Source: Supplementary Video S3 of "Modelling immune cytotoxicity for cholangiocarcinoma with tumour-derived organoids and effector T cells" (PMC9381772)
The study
The authors set up a 3D co-culture of patient-derived bile duct cancer organoids with human blood immune cells or purified T cells, and measure organoid cell death by several readouts, including time-lapse confocal imaging.

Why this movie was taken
It is the T cell only culture, imaged alongside organoid-only culture and co-culture. CD3+ T cells from healthy donor blood were pre-activated for 2-3 days with anti-CD3/CD28 beads and IL-2, labelled with CellTrace Far Red (red), and suspended in organoid medium without nicotinamide, with 10% basement membrane extract and 10% human serum. Green is a caspase 3/7 probe; blue is the nuclear dye Hoechst 33342; both are in the medium. The grey background appears to be transmitted light (not stated). Single panel, 10x air objective, imaged every 6 h for 180 h; no clock or scale bar is visible.

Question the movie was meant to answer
What do the T cells' number, position and caspase 3/7 probe signal look like over time when no organoids are present?

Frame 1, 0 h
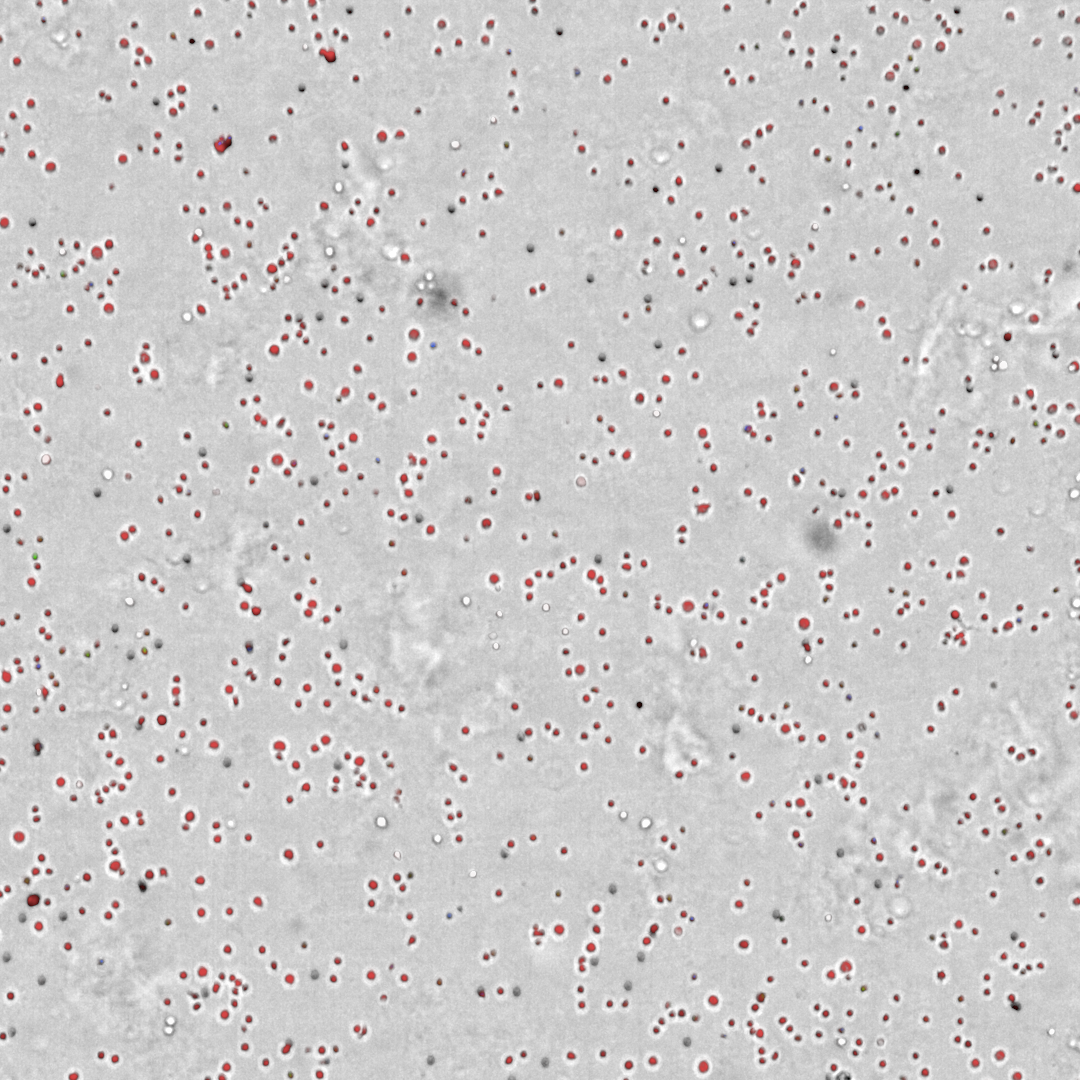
The T cells here are a dispersed, mostly viable population that has been activated but has no tumour target. These human CD3+ cells were stimulated through the T cell receptor and CD28, with IL-2 as a growth signal. That treatment normally drives lymphocytes to enlarge into blasts, divide, crawl and cluster. Once stimulation and IL-2 wane, activated T cells typically contract by apoptosis, so this organoid-free culture shows how much clustering and death the T cells produce by themselves. CellTrace binds intracellular proteins and is halved at each division, so dimming may mean proliferation or dye loss. The caspase 3/7 probe lights up once executioner caspases cleave it and its dye binds DNA. Hoechst brightens most in condensed or permeable nuclei.

At 0 h, hundreds of round, CellTrace-labelled cells lie singly or in pairs, short rows and loose groups, as expected soon after seeding. Their diameters vary, with scattered large cells that are probably blasts among many smaller ones. Only a few cells carry caspase signal, and a few small bodies show mainly Hoechst, probably cells already dead or dying. Unlabelled dark spheres could be leftover activation beads or out-of-focus cells, and the faint textured patches are probably basement membrane extract. A single frame cannot show motility.

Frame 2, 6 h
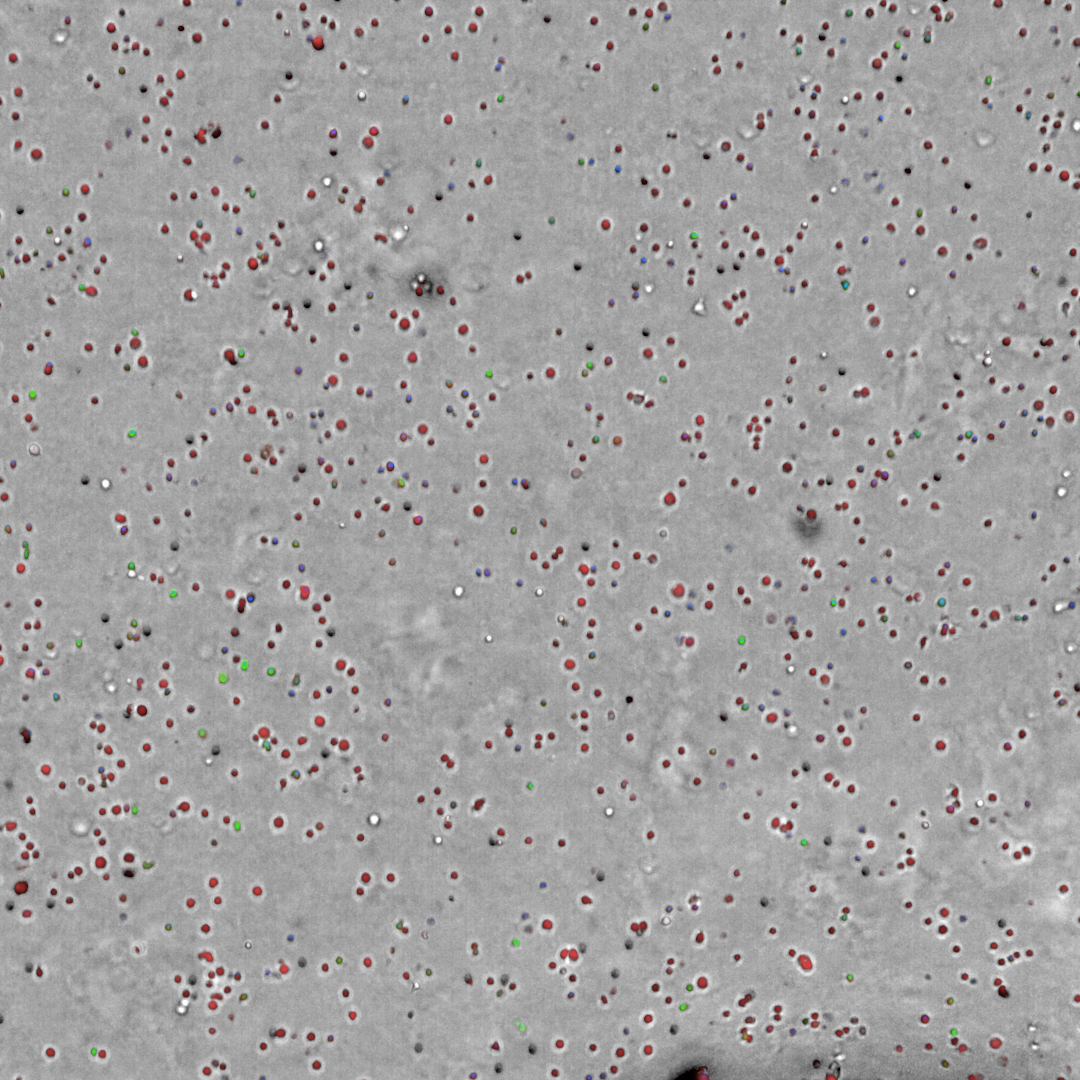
A minority of the T cells have entered apoptosis within the first 6 h, without any tumour cell present. Caspase 3/7 signal has gone from a handful of cells to about 90-100, roughly a tenth of the population, scattered singly across the culture rather than spreading from one site. The positive cells carry about half the CellTrace of their caspase-negative neighbours, and about half of them are still clearly labelled, as expected if label leaks gradually from cells that have only just started to die. They are no smaller than the ordinary small cells, so shrinkage is not evident; what stands out is that nearly all the large, probable blasts remain strongly labelled and caspase-negative. The cause is probably handling stress or loss of bead and IL-2 support; killing between T cells is possible but not shown.

Cells whose signal is dominated by Hoechst, mostly without caspase signal, have risen even more and now outnumber the caspase-positive ones. They probably have condensed or leaky nuclei, although gradual dye uptake would contribute. Nearly half of the cells keep their places after a small shared drift, while the others have moved, which is compatible with widespread crawling. No large clusters have formed, and CellTrace-positive cells still predominate.

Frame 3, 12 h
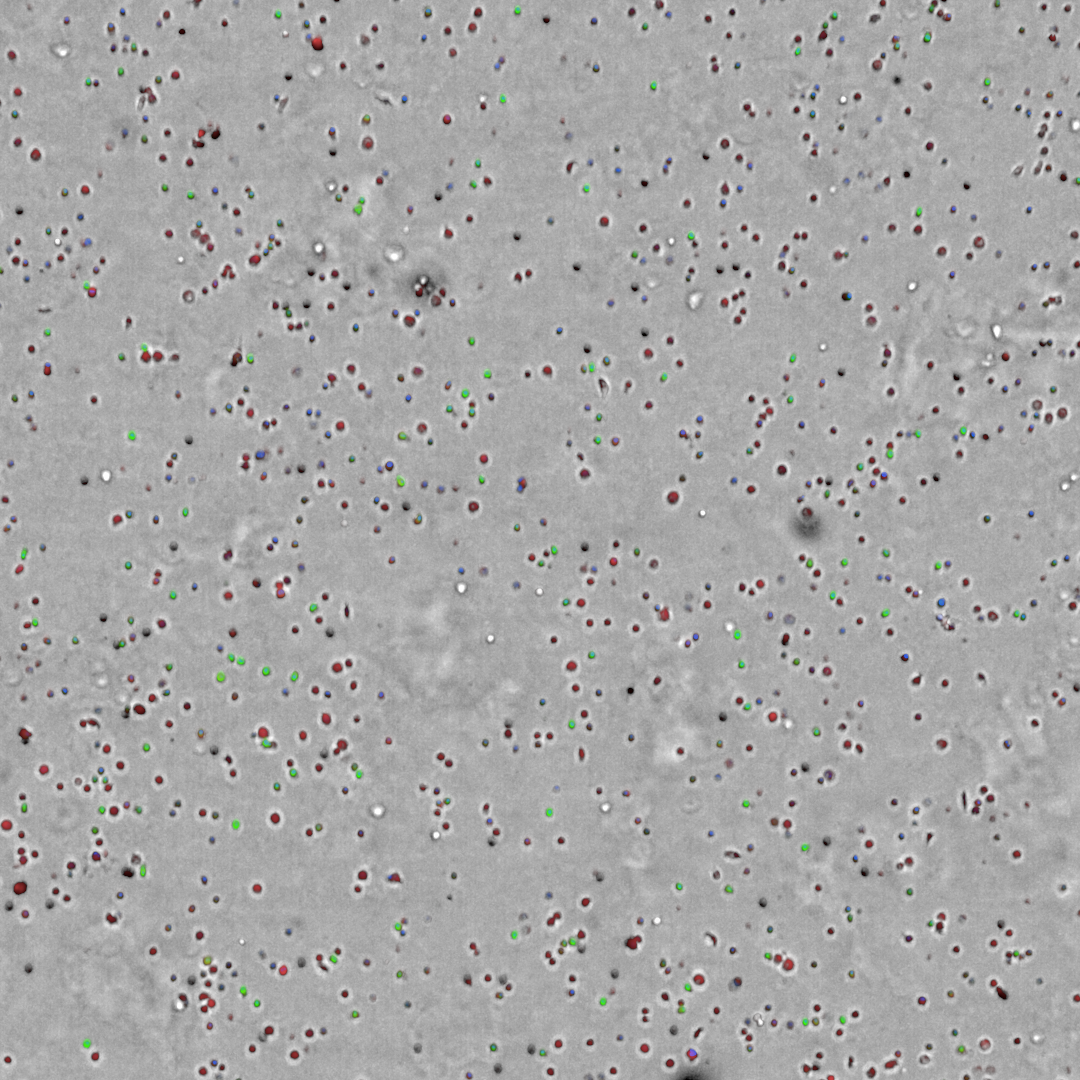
Apoptosis is still spreading through the T cells without any tumour target, and it is now clearly more common than at 6 h. Caspase 3/7-positive cells have roughly doubled and remain scattered, mostly as small cells with weak CellTrace, which favours each cell dying on its own schedule, probably as activation and IL-2 support fade. Several cells positive at 6 h sit unmoved and still bright, so corpses are not being cleared promptly and the signal partly accumulates. Most large, probable blasts stay caspase-negative.

Some surviving cells have become elongated or curved, a shape typical of polarised, crawling T cells; with neighbours rearranging between frames, this strengthens the case for migration, although paths cannot be followed at 6 h spacing. CellTrace is dimmer in many cells without an obvious rise in number, so division alone is unlikely to explain it; dye loss or bleaching probably contributes. One large oval blast may have divided into two. No large clusters have formed.

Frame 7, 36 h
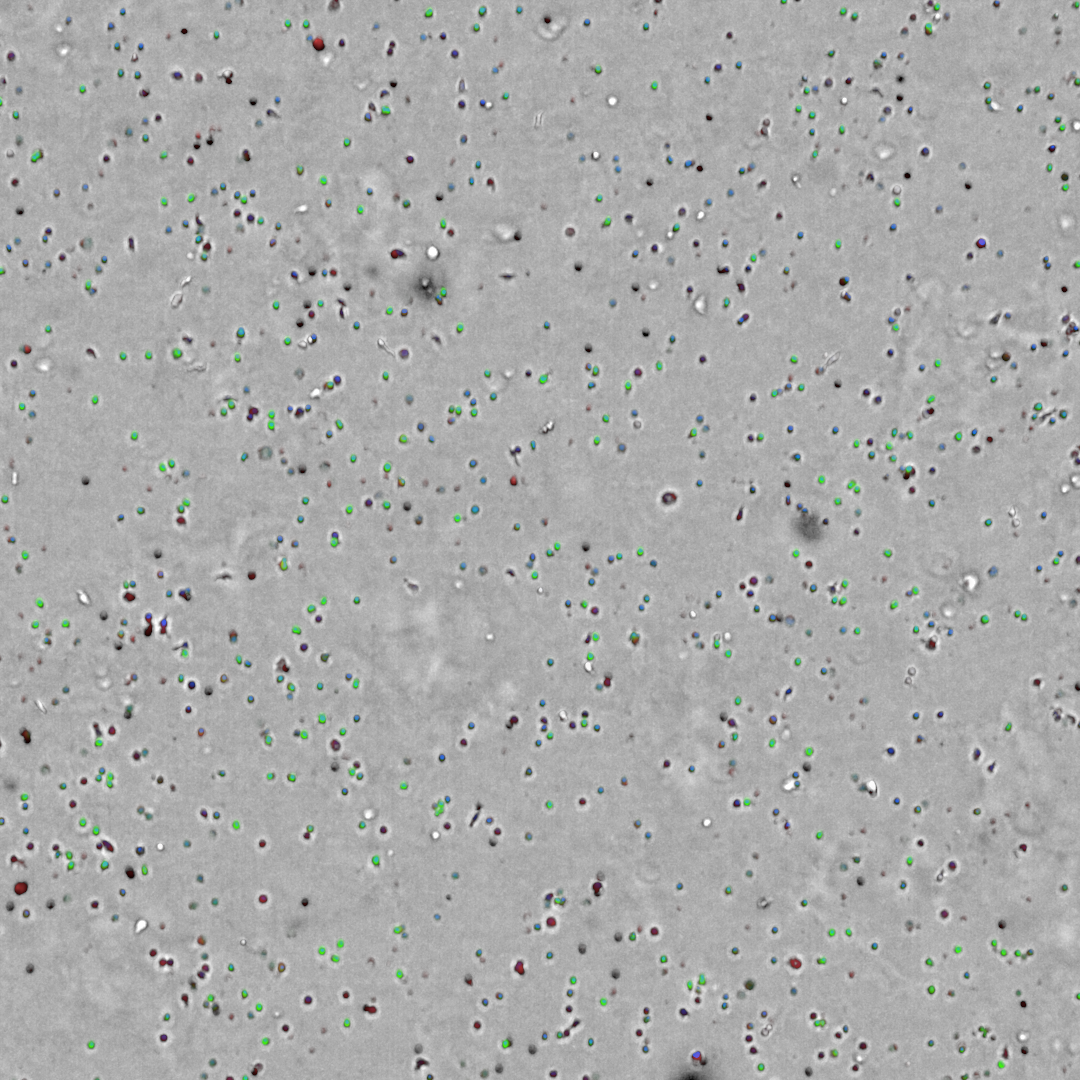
Apoptosis has overtaken survival in this target-free culture. Caspase 3/7-positive cells rise steadily, from about 200 at 12 h to more than 400 at 36 h, which is over half of the labelled cells. They remain scattered, so each cell still appears to die on its own schedule, probably as bead and IL-2 support wanes. The blasts are no longer largely spared: strongly CellTrace-labelled large cells have become scarce, and at the site of at least one there is now a caspase-positive body. At least one other large blast is still caspase-negative.

Many stationary cells that become caspase-positive in this interval were already dominated by Hoechst 6 h earlier, probably cells whose membranes or chromatin had changed before the probe signal built up. CellTrace fades by about a third in caspase-negative cells without expansion, favouring dye loss or bleaching over division.

The dead do not lie still. After the shared drift, 20-30% of caspase-positive bodies shift by most of a cell diameter in each 6 h step, and fewer than half of those bright at 12 h can be followed in place to 36 h. Elongated cells keep changing place among them, some still carrying CellTrace and others almost unlabelled, so crawling T cells are probably jostling the corpses; contaminating myeloid cells remain possible. No large clusters form.

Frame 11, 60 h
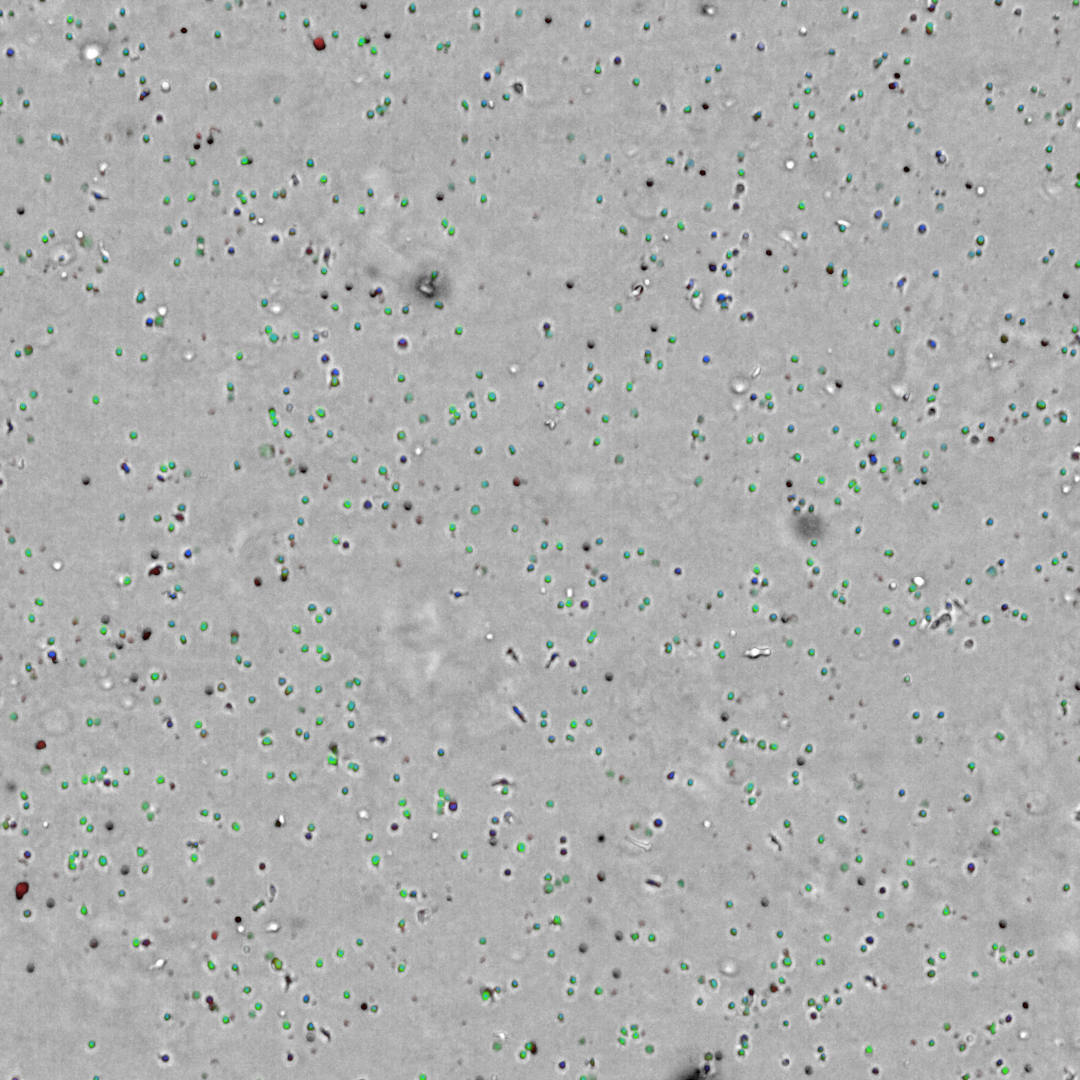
Most T cells in this target-free culture have now died or are dying. Caspase 3/7-positive bodies dominate the field, nearly nine in ten of all labelled bodies, and most of the change is in place by 54 h. Many bodies that were mainly Hoechst-positive at 36 h have gained caspase signal without moving, while bright caspase-positive ones have gained Hoechst. The two states are converging, as expected if apoptotic cells become leaky and both DNA-binding dyes build up in uncleared corpses. Part of the rise is therefore older death becoming visible, not only new caspase activation.

One large blast, caspase-negative and almost stationary until 36 h, polarises at 42 h: it stretches out with its remaining CellTrace gathered at one end, and by 48 h it has left. It had been dimming without dividing, so crawling cells with little CellTrace can come from labelled T cells by dye loss alone. The two largest CellTrace-bright bodies have kept their place and shape, so these are probably aggregates or dead cells.

A minority survives: elongated cells still change place between frames, some with residual CellTrace, others with a clear Hoechst-stained nucleus without caspase signal, so strong Hoechst alone does not mark death. Meanwhile about a quarter of the corpses are displaced every 6 h, probably by these passing cells. There is still no expansion or large clustering.

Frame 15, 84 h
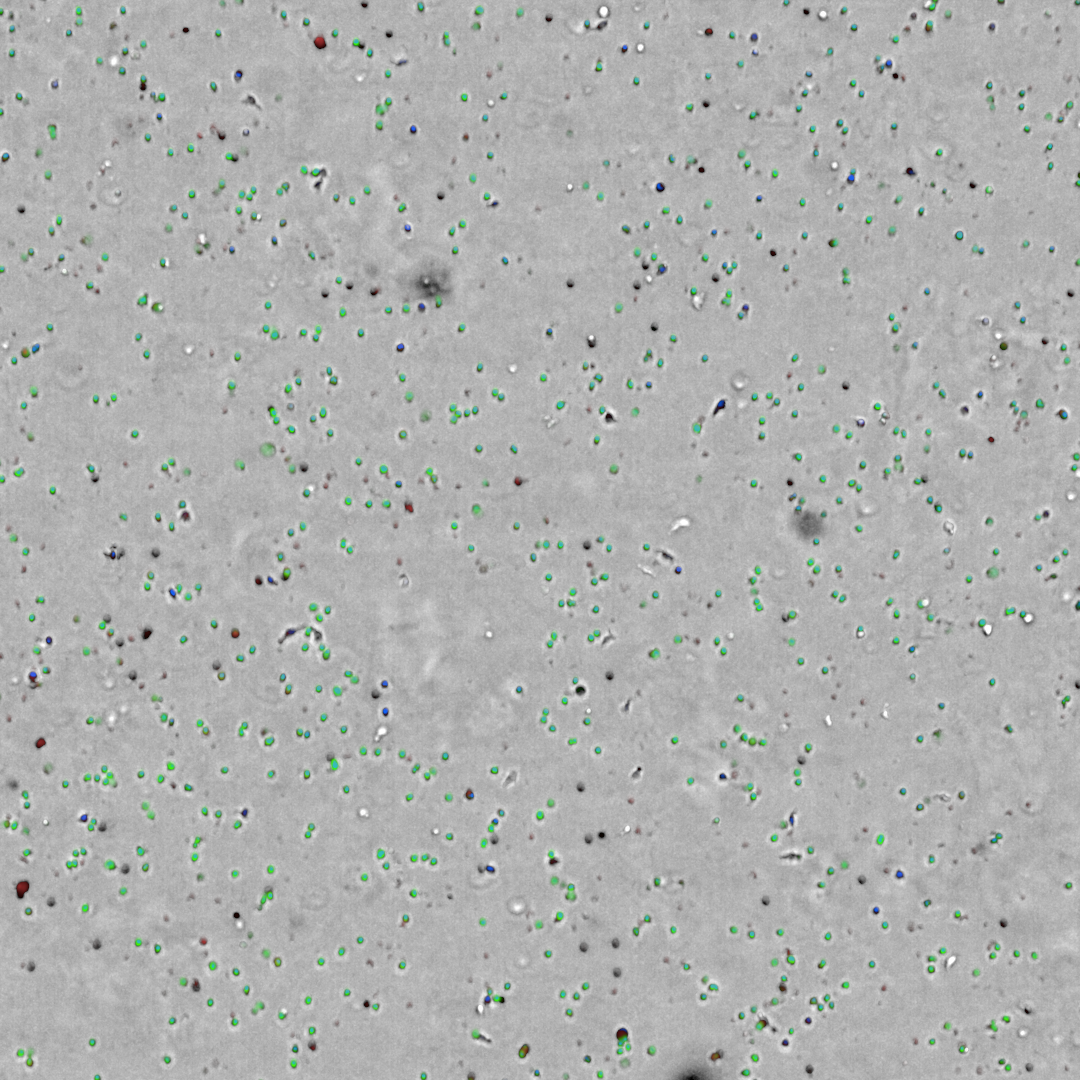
The death wave is nearly exhausted, because few cells are left to die. Caspase 3/7-positive bodies increase by only about a tenth from 60 to 84 h, far less than over the first 54 h. The main change is that many bodies still dominated by Hoechst at 60 h now carry stronger caspase signal, continuing the convergence of the two dyes. Corpses accumulate without obvious clearance, so the signal is now mostly a record of past death, not a rate of killing. Rounded, caspase-negative cells with Hoechst-stained nuclei have become fewer, probably because they joined the dead.

The corpses are not at rest, however. Around a fifth of them still shift by most of a cell diameter in every 6 h step, relative to neighbours that stay put, and only about half of the bright ones can be followed in place from 60 to 84 h. Such local, uneven movement fits jostling by living cells better than flow or gel drift. A small living minority is there to do it: elongated or irregular cells with bright nuclei, no caspase signal and little CellTrace appear in new places every 6 h, some right beside corpses, although they are now about half as many as at 60 h. They could be T cells that lost CellTrace or contaminating myeloid cells; contact alone does not show engulfment. The largest CellTrace-bright bodies remain immobile. There is no expansion or large clustering.

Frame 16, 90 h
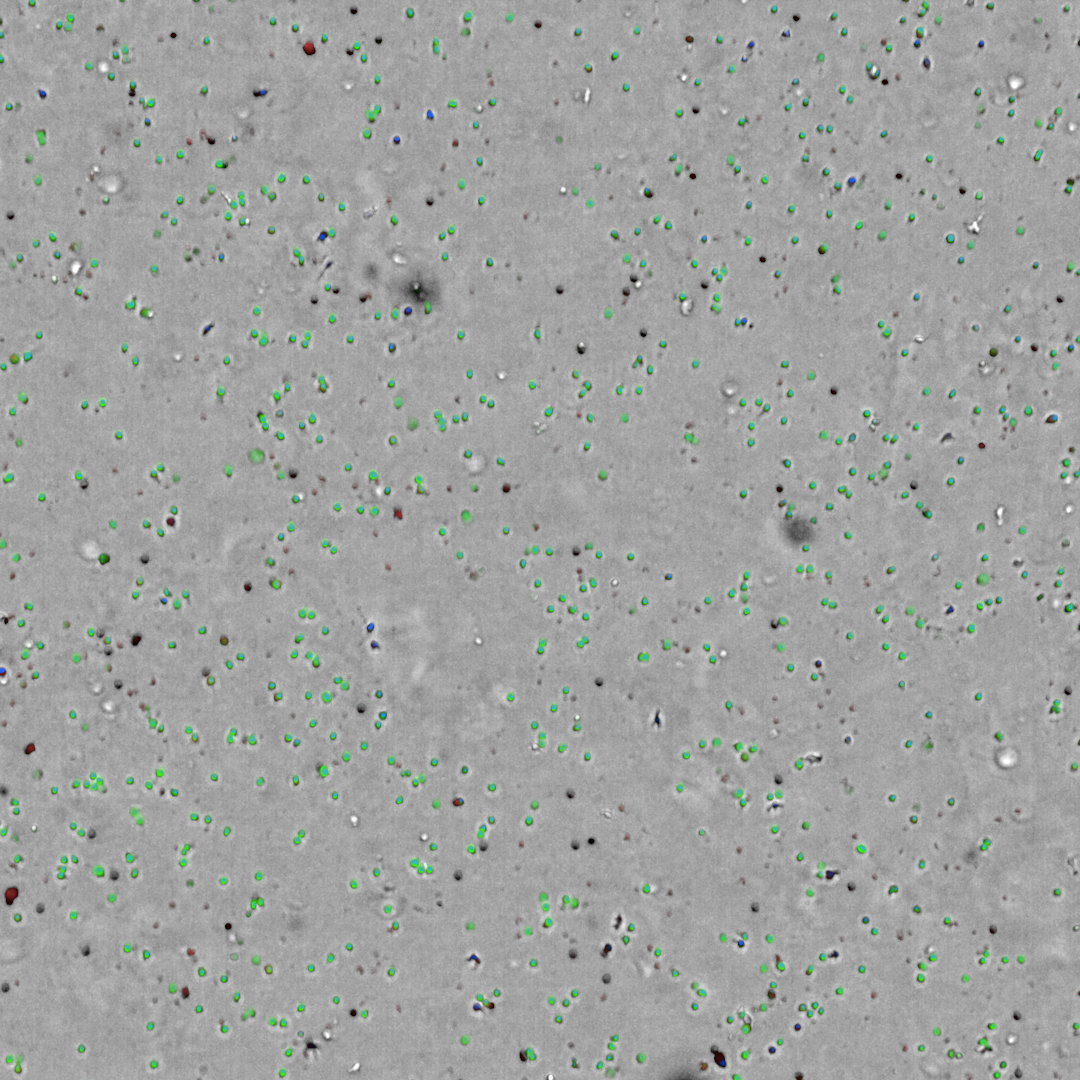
The caspase wave has almost run out, and what remains is a field of corpses still being rearranged by a small motile minority. After allowing for a larger shared shift of the field, about four in five caspase 3/7-positive bodies hold the same positions relative to their neighbours as at 84 h, and the rest have moved locally. Round bodies that were dominated by Hoechst now look caspase-positive in place. Caspase signal also strengthens across the whole population as the transmitted light dims, so part of this apparent gain is an imaging or display step and not new killing.

At least one late death does occur. A cell that at 84 h had a ragged, broken outline around a Hoechst-bright nucleus lies at 90 h as a rounded, caspase-positive body, probably the same cell.

The elongated survivors have been replaced within 6 h. Several have left their former sites, and similar cells with Hoechst-stained nuclei and no caspase signal appear elsewhere, which fits continued crawling, although individuals cannot be matched. One large CellTrace-positive, Hoechst-positive cell has also left its site, and a similar one now lies elsewhere near the same edge. It could be a labelled T cell that still moves, or a phagocyte carrying labelled debris. The largest CellTrace-bright bodies stay put, and wholesale corpse clearance, expansion and large clusters remain absent.

